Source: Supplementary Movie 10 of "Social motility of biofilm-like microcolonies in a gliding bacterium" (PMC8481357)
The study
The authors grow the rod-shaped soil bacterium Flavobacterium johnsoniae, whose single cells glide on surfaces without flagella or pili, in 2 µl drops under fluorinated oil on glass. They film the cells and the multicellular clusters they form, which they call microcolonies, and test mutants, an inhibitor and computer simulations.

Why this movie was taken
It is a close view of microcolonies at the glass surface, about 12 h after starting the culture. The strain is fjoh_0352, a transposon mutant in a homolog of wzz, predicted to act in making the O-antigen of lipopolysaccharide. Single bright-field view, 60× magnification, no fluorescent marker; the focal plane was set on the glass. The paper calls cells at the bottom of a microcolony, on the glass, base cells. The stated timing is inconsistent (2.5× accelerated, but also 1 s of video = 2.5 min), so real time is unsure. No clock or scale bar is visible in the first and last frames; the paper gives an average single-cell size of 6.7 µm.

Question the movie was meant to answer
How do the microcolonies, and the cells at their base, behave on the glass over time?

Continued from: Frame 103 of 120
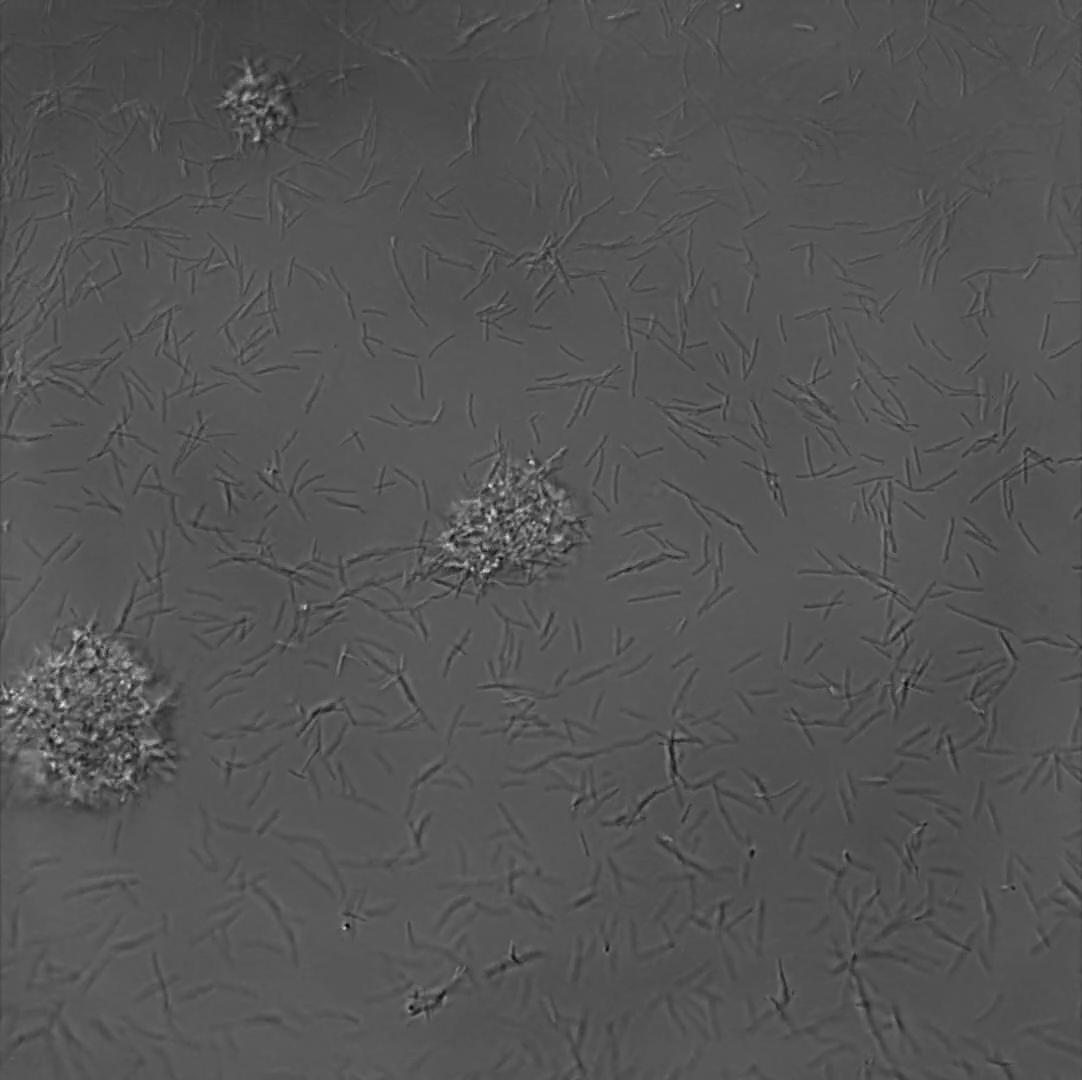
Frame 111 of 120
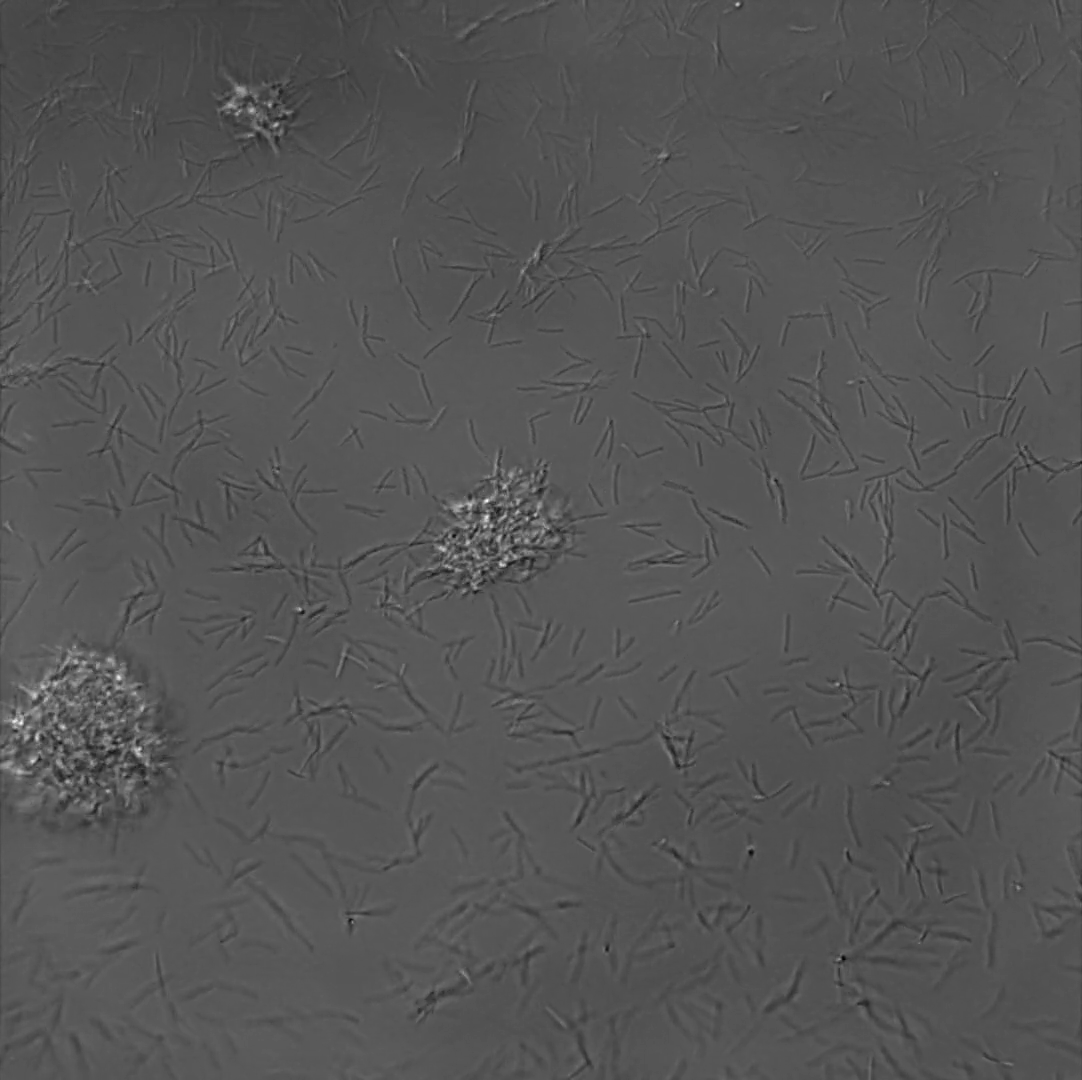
The largest microcolony is crawling again, now directly away from its old chain, by about half a cell length and mostly in the second half of the interval. Its rim toward the chain withdraws as the opposite rim advances, and the last trace of the absorbed tuft's peak rounds off. The chain's outer rods stay on the glass and a gap opens, so base-cell traction, or cohesion within the cluster, probably overcame the few adhesin contacts holding them.

The joined pair corrects its skew: its far flank draws in by up to half a cell length and its upper prongs shorten, while one chain still meets its near flank. Released grip on the far side, followed by cell–cell gathering, would explain this, though a pull through the chain could help.

The small microcolony projects spikes again. Between it and the pair, a loose star of single rods condenses a dense core, perhaps an early cluster, although earlier tufts reopened.

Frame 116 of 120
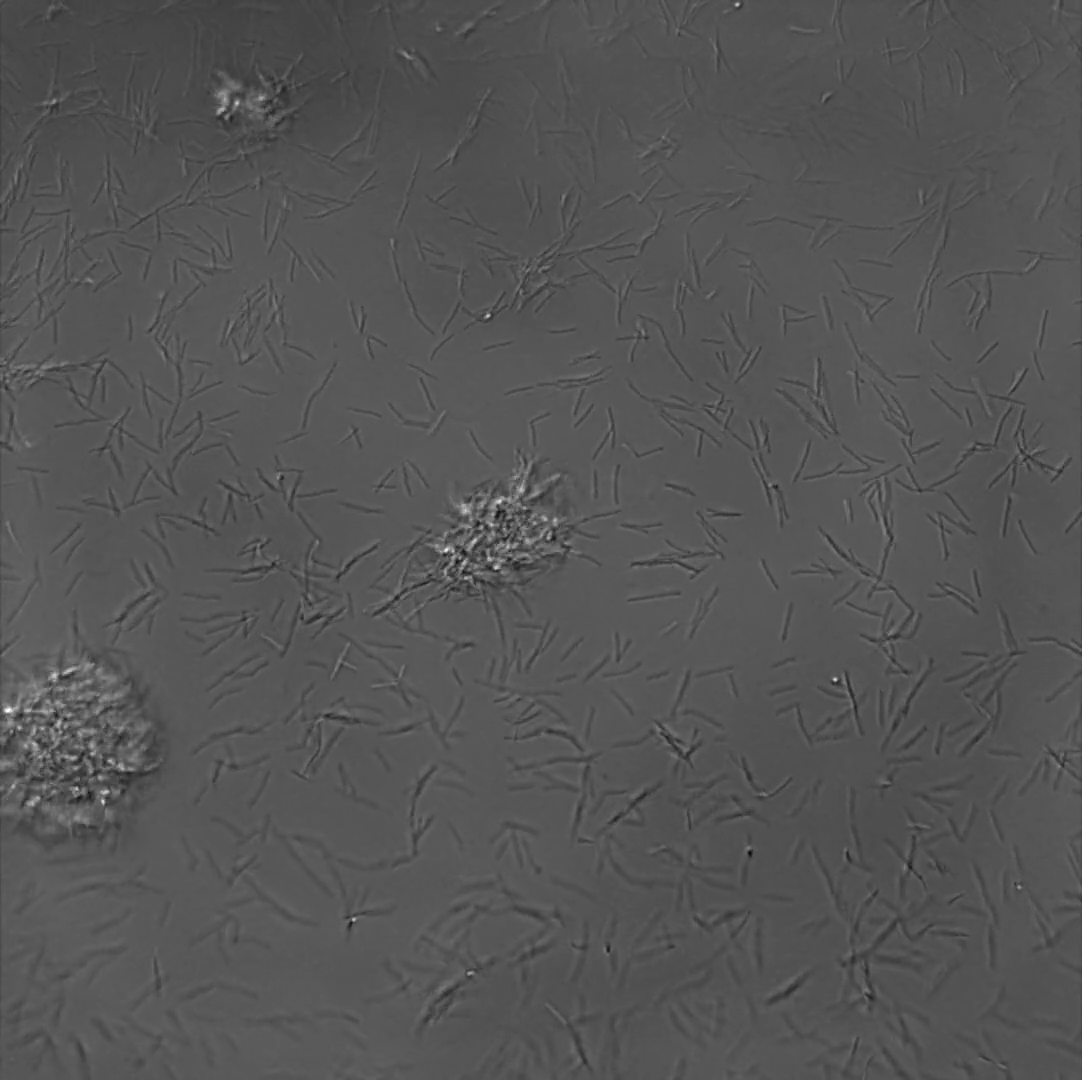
The joined pair is being drawn out between two ends instead of compacting further. Its upper prongs gather into a peak as the shoulder beside them recedes, while rods on the lower near flank line up into a bundle reaching outward. The chain that met this flank breaks, leaving its rods on the glass, so one contact is lost as another group extends. Base cells pulling in opposite directions would explain the slanted shape, though rods gliding out along their neighbours could also form the bundle.

The largest microcolony crawls more than half a cell length further from its old chain, obliquely and partly out of the field: the rims facing the chain and the field interior withdraw and the lower rim advances, each by about half a cell length, while the base texture keeps reshuffling.

The small microcolony shifts by about half a cell length and opens into two lobes. Its lower spikes go and the cells between the lobes blur, perhaps because cells there released the glass and tilted upward while the two sides kept separate grips. The loose star's dense core opens into spread rods, so it was not a stable early cluster: a few cells' contacts probably hold too weakly against their own gliding.

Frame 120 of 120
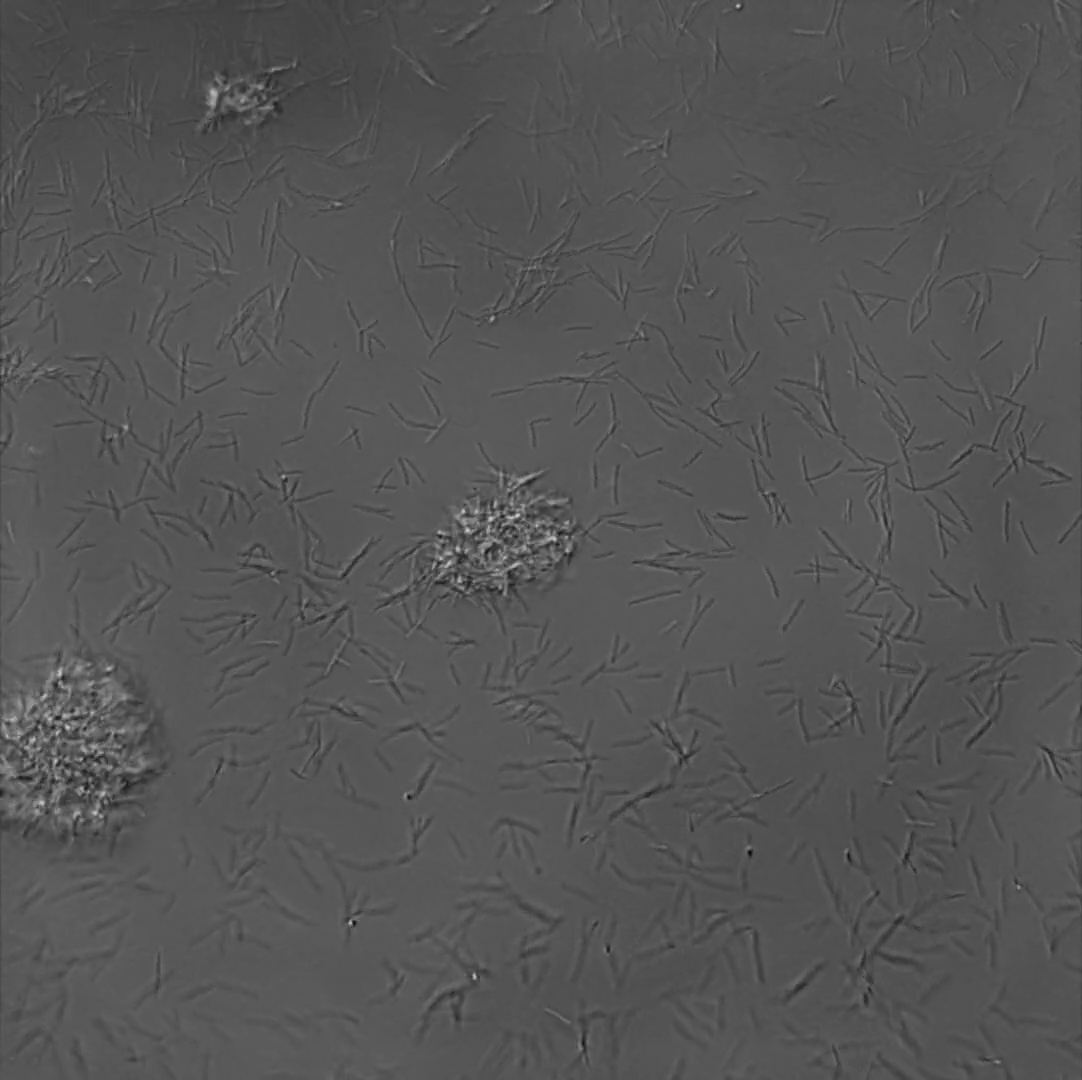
The joined pair reverses its elongation and compacts again: its upper peak sinks into the body, leaving a few slanted prongs, and the bundle on its lower near flank thins but still reaches outward. Rods at the peak probably lost their grip on glass and cohesion gathered them in, although some could have tilted out of focus. The opposing pulls suggested earlier were therefore short-lived.

The largest microcolony nearly stalls while its base texture keeps changing, consistent with active base cells whose forces balance. The small microcolony hardly travels, but its two lobes become one elongated body again as the blurred cells between them sharpen and rods project, which fits cells settling back onto the glass. The nearby loose star stays open.

Over the movie, then, microcolonies crawl intermittently, change direction, merge and shed rods while many single cells nearby hold position. Base-cell traction explains this best, but adhesins are not visible, and without a wild-type comparison the Wzz homolog's contribution cannot be judged here.

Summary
Flavobacterium johnsoniae glides by driving surface adhesins, chiefly SprB in other work (PMC8986121), along its envelope. Many cells gripping both glass and neighbours could therefore move a whole cluster, though the adhesins are not visible here. Times are given as frames because the real interval is uncertain.

At frame 1, scattered rods surround four microcolonies. By frame 21 two neighbours, each having moved about a cell length, have joined. They keep a waist until about frame 47, lose most of their notch by frame 73 and form one compact mass by frame 96. The largest microcolony crawls into the field (frames 31–43), nearly stalls, reverses by frame 62, turns toward a neighbouring tuft (frames 62–73) and takes it in by frame 87, then moves toward the field edge and away from its old chain (frames 96–116), leaving rods behind. The small microcolony repeatedly extends and loses radial rods, wanders by a little over a cell length before coming partly back, and briefly opens into two lobes at frame 116. Many nearby single rods stay put, which argues against drift, and the number of separate rods stays about the same, so motion rather than growth makes these changes. Cohesion probably gathers cells while shifting base-cell traction moves and deforms each cluster.

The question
The movie answers this partly. It clearly shows that microcolonies on glass are mobile and deformable: they crawl by fractions of a cell length per interval, stall, reverse and turn (frames 35–73), merge (frames 11–96) and exchange rods with their surroundings (frames 47–57, 87, 111). Their base texture reshuffles even when the cluster hardly moves (frames 47 and 120), so base cells appear to stay active without always producing net travel. Individual base cells cannot be followed through the crowd, so their speeds, grips and forces remain unresolved. That base cells drive the movement is an inference. It fits the study's low-magnification movies of this mutant: untreated microcolonies keep moving and merging, whereas with CCCP, which collapses the proton motive force, their movement fades until they are nearly fixed. Those two movies differ in culture age, and CCCP affects more than gliding. The mutation's effect cannot be judged without wild type.

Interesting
First, the merged mass at the end covers about 11–18% less glass than the two original clusters did together at the start, depending on where the outline is drawn. Cells may have moved upward, packed more tightly or left. Confidence is moderate for the decrease, low for the cause; confocal stacks of labelled cells with cell counts would distinguish these.

Second, small stars and tufts repeatedly condense and reopen (frames 35–40, 111–116), whereas the larger clusters persist. Cohesion may outlast gliding forces only above some cell number, or older clusters may hold more matrix; the study's ConA-stained movie of this mutant shows matrix cores inside large microcolonies. Confidence is moderate for the pattern, low for the cause. Tracking lifetime against size, with matrix staining, would test this.

Third, the two neighbours joined early but kept a waist or notch for much of the movie. The aggregate may behave as a slowly relaxing, active material, with glass grip resisting rounding. Separate matrix cores could also hold the halves apart: in the ConA movie one microcolony with a single outline contains two stained cores, perhaps from an earlier merger. Confidence is moderate. Following stained cores through fusion, on low-adhesion glass, after gliding inhibition, and in wild type and the wzz-homolog mutant would separate matrix, grip, motility and lipopolysaccharide effects.

